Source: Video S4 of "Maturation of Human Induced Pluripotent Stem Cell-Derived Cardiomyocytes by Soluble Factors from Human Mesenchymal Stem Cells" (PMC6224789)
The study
The authors differentiate human induced pluripotent stem cells (line 253G1) into cardiomyocytes and test whether culture with human bone marrow mesenchymal stem cells (MSCs), or only with the soluble factors they release, changes the cardiomyocytes' structure, beating, calcium handling and metabolism.

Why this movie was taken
It is a representative recording for the motion analysis of contractility. The cardiomyocytes shared medium with MSCs across a Transwell membrane (3 µm pores, no direct contact) for 3 days; the MSCs were removed before the assay. A single panel shows a greyscale image of the culture with a colour overlay of motion velocity: red is high velocity, blue is low. The colours are computed from movement and are not a fluorescent marker. The comparison group, cardiomyocytes cultured alone, is in a separate movie. Frame interval and scale are not given.

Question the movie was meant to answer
Where in the culture do the cells move, how fast, and how does this vary over time?

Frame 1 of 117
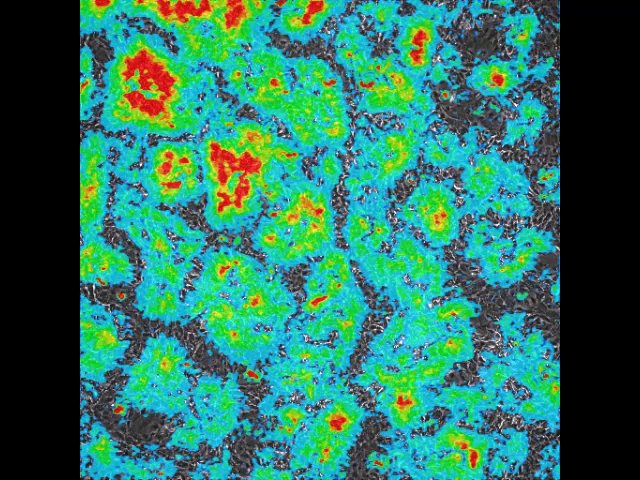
The culture is a sheet of human iPSC-derived cardiomyocytes, conditioned for three days by factors that MSCs released across a membrane. The MSCs are gone, so any motion comes from the cardiomyocytes or from neighbours they tug. In such cells generally, an action potential opens L-type calcium channels, the sarcoplasmic reticulum releases more calcium, and myosin pulls on actin in the sarcomeres; calcium is then pumped away and the cell recoils. Gap junctions pass the excitation on, so a connected sheet can beat almost as one. The velocity map tests where, how fast and in what rhythm this machinery moves the cells, and speed should peak twice per beat, once in shortening and once in relaxation.

The sheet is already moving: most of the field exceeds the overlay's threshold at once, which suggests electrically coupled cells caught mid-beat. Speed is uneven. A few multicellular patches move fastest, with speed falling off around them, as if strong contractors drag their surroundings. Narrow, nearly still bands separate the patches; they may be lines where opposing pulls cancel, or stiffer or non-contractile cells. Speed carries no direction, so this frame cannot separate contraction from recoil, and without the control movie it shows no MSC effect.

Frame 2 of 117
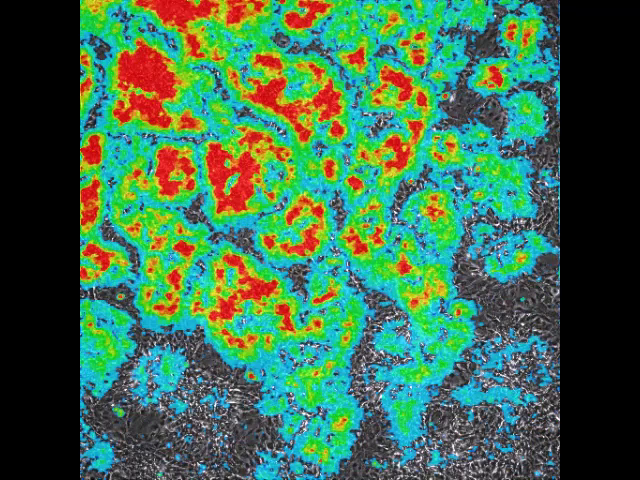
A new movement is sweeping the sheet, probably the start of shortening. Cardiomyocytes around the patches that were already fastest speed up, while those on the opposite side fall quiet, many below the threshold. Time is probably missing between these two frames. In the overlay-free recording of the same field, the cell groups sit partly drawn in at the first frame and almost relaxed here, so the earlier motion was probably recoil and this is the next beat. The quiet side has probably finished that recoil and not yet begun to shorten. A conduction delay through gap junctions could cause the lag, as could regional differences in calcium release or in stiffness. Coupling remains plausible, but the motion is staggered rather than in near unison.

Several groups now have a fast rim around a slower core, as expected if cells move toward or away from a shared centre, where displacement is smallest. Slow seams persist between accelerating neighbours, which fits opposing pulls meeting there, though stiff or non-contractile cells remain possible.

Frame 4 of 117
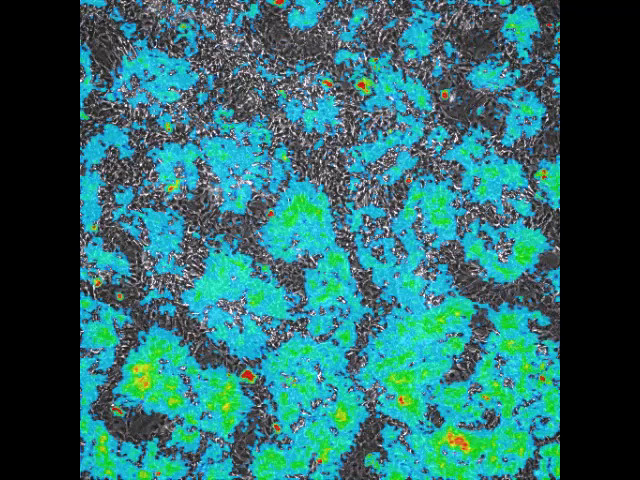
The sheet completes a burst of motion that passes across it in order. The cardiomyocytes that led at the previous frame have slowed, many of them to below threshold, while those on the lagging side surged to comparable peak speeds and are now decelerating too. Residual motion is strongest where the peak came last. The cell groups have drawn in toward their centres over these frames, as the overlay-free recording of the same field shows, so the burst is shortening. The sequence favours excitation spreading through gap junctions, with each region's calcium release slightly delayed, over stiffness differences alone. Pacemaker site and conduction speed remain unknown, and the drop in speed may look too abrupt because a frame is probably missing just before this one.

Patches gain speed in place, but different groups do so in turn, so no single set of cells drives the motion throughout. The lagging cells, which moved at the first frame and then paused, were probably finishing the previous recoil before shortening here. Some smooth, texture-poor areas stayed slow even as neighbours peaked, suggesting non-contractile or poorly coupled cells there, although motion tracking is less reliable where there is little texture.

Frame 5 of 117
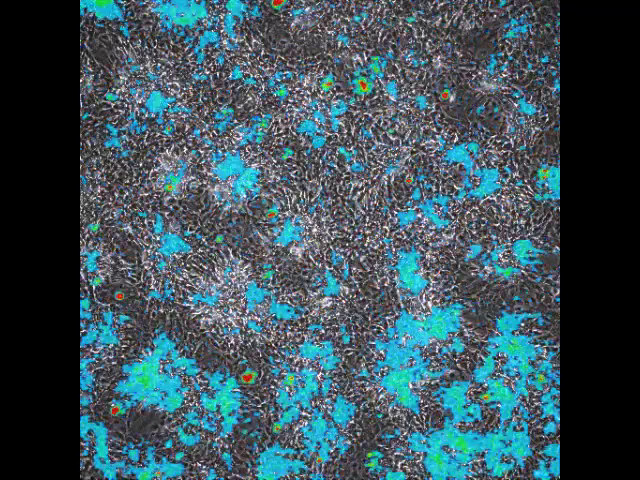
The sheet is near peak shortening and holding it, so motion fades almost everywhere: nearly all cardiomyocytes have slowed, and many on the side that led have dropped below threshold. In the overlay-free recording of the same field, the cells have hardly moved since the last frame and the groups remain drawn in toward their centres. This quiet is therefore a turnaround, not rest. Cross-bridges are presumably still attached and calcium still raised, before SERCA and the sodium-calcium exchanger clear it. The side that peaked last still moves in broad patches, but its fast cores are mostly gone, so the staggered order holds through the deceleration.

A few cell groups at the far edge of the leading side have sped up against this trend. They shortened earliest, so they may be the first to begin recoil, but one frame cannot show it.

Tiny spots stay at top speed while the muscle around them slows. They are probably loosely attached cells or tracking errors, so they should not count as peak contractile speed.

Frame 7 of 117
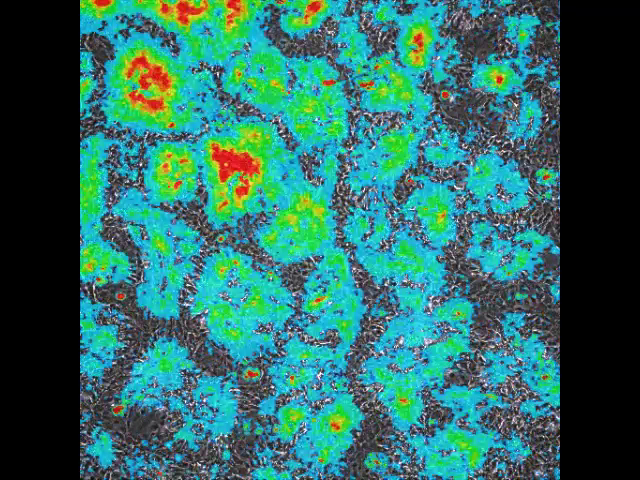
The sheet begins to recoil almost at once, starting on the side that led. The groups that sped up against the trend at the last frame were therefore its first cells. The leading groups accelerate while the lagging side is still going quiet. By now most of the sheet moves, with the leading groups near top speed and the lagging side still slower. In the overlay-free recording of the same field, the groups start spreading back outward over these frames, so this is relaxation rather than a second beat. Calcium is presumably being pumped back into the sarcoplasmic reticulum and out of the cell, which lets cross-bridges detach and the stretched surroundings pull the cells back. The same side leads in shortening and in recoil, which fits calcium removal inheriting part of the stagger set by conduction through gap junctions.

Each region paused only briefly, so the held contraction is short. Narrow still seams again separate the moving groups, as expected if each recoils about its own centre.

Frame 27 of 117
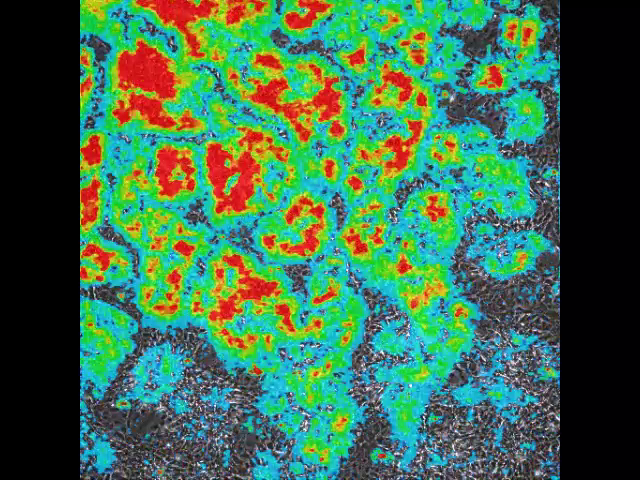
The sheet keeps beating in the same order, and two kinds of movement now separate. In the slower one, which resembles the last note's, nearly all the cardiomyocytes move together at moderate speed; the leading side then fades first and the sheet takes several frames to quieten. A faster one follows: groups on the leading side start abruptly, and one frame later much of the sheet is near top speed while the far lagging side is barely moving. The same burst came 13 frames earlier.

The overlay-free recording of the same field gives the directions. In the fast burst the cell groups draw inward, so it is shortening, probably triggered by excitation crossing gap junctions. In the slower movement they return outward along almost the same paths, so it is recoil, probably limited by calcium removal and cross-bridge detachment. On the map, recoil peaks at roughly two-thirds of the shortening speed, so the higher speed now reflects phase, not stronger beating.

Bright foci stay visible in every phase and brighten only slightly when the groups shorten, so they mark lasting structure more than contraction. The seams and smooth slow areas persist, so they are stable features of the tissue.

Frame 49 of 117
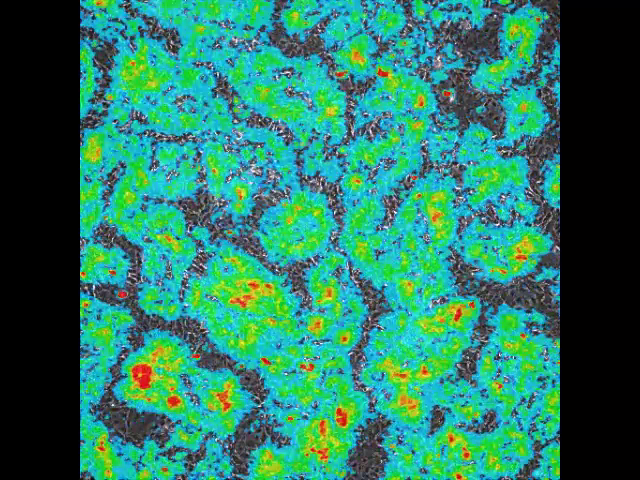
The cardiomyocytes are in the slower movement of the beat, probably recoil, so their lower speed than in the last note reflects phase, not weaker contraction. After a pause so brief that the lagging side had barely stopped, a few separate groups on the leading side moved first and neared top speed. Motion then spread through the sheet over several frames. Those groups are now slowing while the lagging side peaks.

The early groups were also among the fastest in the last burst, so cells that shorten early probably relax early. This fits calcium removal and cross-bridge detachment inheriting the timing of gap-junction conduction. Their patchy start suggests that local calcium handling or stiffness adds to the delay.

The lagging muscle, almost still at the last note, now moves briskly within its own seams, so it is late rather than weak or non-contractile. The seams and smooth still areas keep their positions, and beating shows no clear lasting change.

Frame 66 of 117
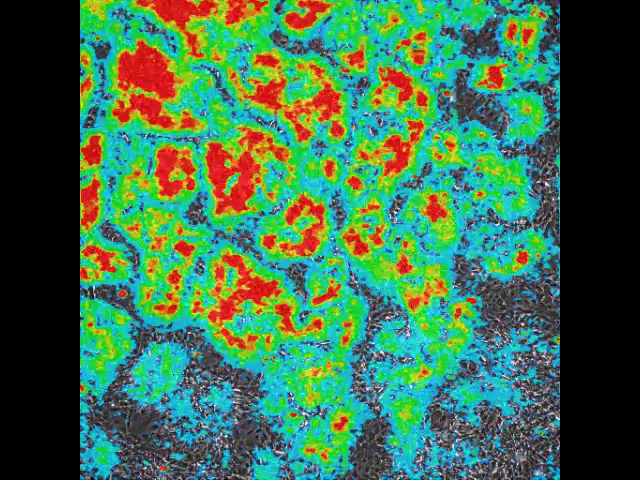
The sheet is launching another beat, and its beat pattern is preserved: excitation still seems to enter from the same side. The cardiomyocytes there jump from near stillness to top speed, and within one frame fast shortening spans most of the sheet while the far lagging side has only slow, patchy motion. The higher speed than at the last note again reflects phase, not greater strength.

Just before this, the recoil ran its usual course, with the leading side fading first. Partway through, the speed map almost reproduced the last note's, 13 frames later and down to individual groups. Thirteen frames probably equals one beat, since this burst falls three such intervals after the one at frame 27. Such regularity favours a stable pacemaker and fixed gap-junction conduction, with consistent calcium cycling.

Leading cells shorten again while some lagging cells are still finishing recoil, so rest between beats is short. Seams and still areas stay in place.

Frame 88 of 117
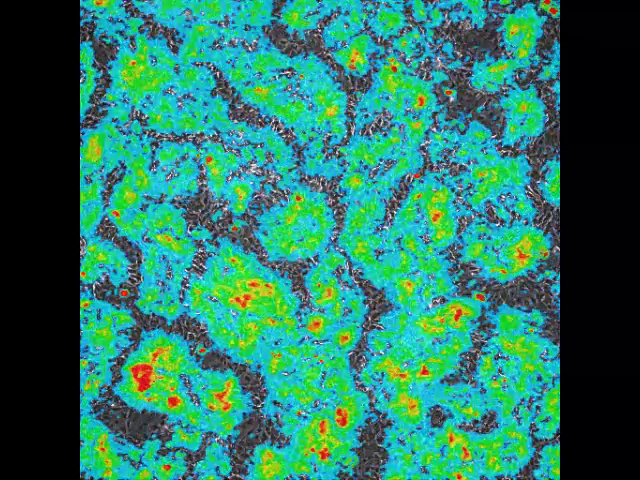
The sheet keeps its rhythm and pattern of motion, with no sign of fatigue or rearrangement: peak speeds in shortening and recoil stay within a few percent from beat to beat. The cardiomyocytes are past the peak of recoil: groups on the leading side have slowed while the last lagging groups peak, and the overlay-free recording of the same field shows the groups moving outward. This is the phase seen at frame 49, exactly three 13-frame intervals ago, which supports counting 13 frames as one beat, with shortening and recoil each giving a speed peak.

The turnaround before this recoil was only about one frame of near stillness. A few leading groups then moved first and neared top speed, but the fastest lagging cells peaked about three frames later, whereas shortening peaks spread over less than two. Local differences in action potential duration, calcium removal or stiffness probably add to the conduction delay.

The seams look broader than at the last note only on the leading side, where slowing recoil drops more cells below threshold; on the lagging side, which had barely begun to move then, the still area has shrunk. No contractile tissue was lost.

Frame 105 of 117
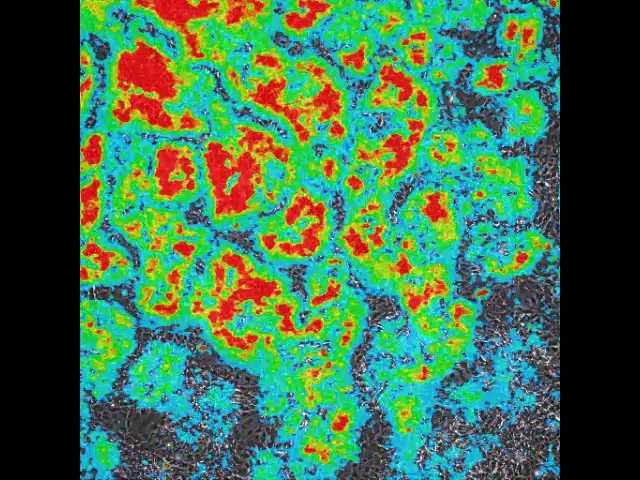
The sheet is shortening again on schedule, so its pacemaking and conduction path have probably held steady. This burst falls 39 frames, or three 13-frame beats, after the one at frame 66, and the recoil before it reproduced the last note's speed map, again 13 frames later. The return to top speed therefore reflects phase, not stronger contraction.

Shortening advanced as a front: after near stillness, a few leading groups accelerated first, and one frame later most of the sheet was moving fast while the far lagging corner stayed nearly still. Recoil kept that order only loosely. A central group that shortens slightly after its leading neighbours was the first to recoil fast, while a far lagging group was late in both. Over the last full beat, the timing of shortening predicted the timing of recoil only moderately (correlation about 0.5), so early shorteners relax early as a tendency, with local action potential duration, calcium removal or stiffness probably adding the rest. In another human iPSC-cardiomyocyte sheet, relaxation likewise began at the centre although excitation crossed from one region (PMC7511828). Recoil speed itself mostly follows shortening speed, though one early group recoiled only moderately.

The seams remain, and nothing here isolates an MSC effect.

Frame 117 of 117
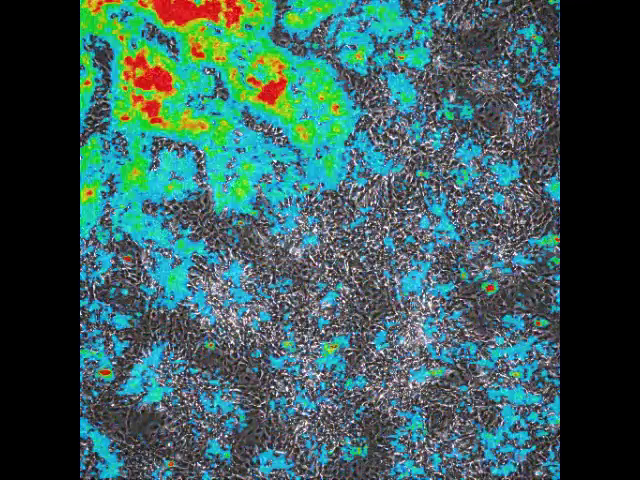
The sheet is starting its next beat, and the movie ends with excitation probably just entering from the usual side. Cardiomyocytes there, some at the edge of view, jump from near rest to top speed within one frame, so the pacemaker may lie outside the field. Most of the sheet ahead is still or slow, and this onset comes 12 frames after the last note's burst, which was already one frame into its spread, so the 13-frame beat holds. Slow motion beside the leaders could be early shortening or passive tugging.

The recoil before this onset faded over several frames, with the lagging side last. The central group that was first to recoil fast also quietened ahead of much of the sheet, yet moves only slowly now while its leading neighbours shorten. Its place in the sequence therefore changes between shortening and recoil, beat after beat. This supports local calcium removal, action potential duration or stiffness adjusting an order that activation sets only in part.

Rhythm and pattern persist, but beat rate and any MSC benefit need a time scale and proper comparison with the control.

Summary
The human iPSC-derived cardiomyocytes beat as one coupled sheet, in regional sequence rather than in unison. Excitation probably enters from one side and spreads through gap junctions; local calcium release then drives actomyosin shortening, and calcium removal allows recoil. Each beat gives two speed peaks. Fast, abrupt shortening sweeps the sheet within a few frames (2–4, 27, 66, 105). A brief turnaround near peak shortening follows (about frame 5), then slower, longer recoil (from about frame 7; also 49 and 88), with the lagging side finishing last. The overlay-free recording of the same field supports these phases: cell groups draw inward in the fast burst and spread back along nearly the same paths in the slow one. Nine shortening bursts occur, 13 frames apart except for the first interval, and a tenth starts at frame 117. The recording probably skips time within its first four frames, so frame 1 belongs to an earlier recoil. Entry side, timing, peak speeds and the mosaic of moving groups then held throughout, without visible fatigue.

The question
The movie answers this partly. Where is clear: most of the sheet moves, in multicellular groups separated by nearly still seams, with a few smooth areas staying slow. Frames 1, 27 and 88 show this. How it varies is also clear: speed peaks twice per 13-frame beat, and regions peak in sequence. Frames 27 and 117 show the leading side moving first, frame 5 the lull, and frame 88 recoil. How fast is only relative: many leading groups reach the top of the scale in shortening (27), and recoil peaks at roughly two-thirds of shortening speed. Another overlay movie from the study, of a different field and probably the cardiomyocytes cultured alone, has less tissue above threshold (at most about 47% of the field at once, against 94% here), lower mapped speeds and a slightly longer beat of about 15 frames. That direction would fit a benefit of MSC factors, but it is one field each and neither the speed scale nor the frame interval is known to match. True velocity, beat rate and the size of any MSC effect remain unanswered.

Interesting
1. Recoil does not simply replay shortening. Timing in the two phases agrees only moderately (correlation about 0.5), and a central group that shortens after its leading neighbours is the first to recoil fast, as around frames 97 and 110. Recoil speed, in contrast, mostly follows shortening speed. Action potential duration, SERCA activity or stiffness may vary locally; in another human iPSC-cardiomyocyte sheet, relaxation began at the centre although excitation crossed from one region (PMC7511828). I am fairly sure of the timing, not of its cause; simultaneous voltage, calcium and motion imaging, with partial SERCA inhibition, would test it.

2. Cardiomyocytes form stable mechanical domains. Seams recur in the same places in frames 1 and 88, and several groups have a fast rim around a slower core. In the overlay-free recording their rims move inward farther than their cores, and the seams stretch as the groups shorten. The seams are therefore extended from both sides, but passive stretching could occur in weak muscle or in non-contractile cells. Troponin and fibroblast-marker staining, and cutting along a seam, would distinguish these.

3. The beat interval is regular and rest is short: some lagging cells still recoil as leaders shorten again (66). One dominant pacemaker, perhaps outside the view, could explain this. I am fairly sure of the regularity, less of the source; wide-field voltage mapping, gap-junction block and an HCN-channel blocker would test it.

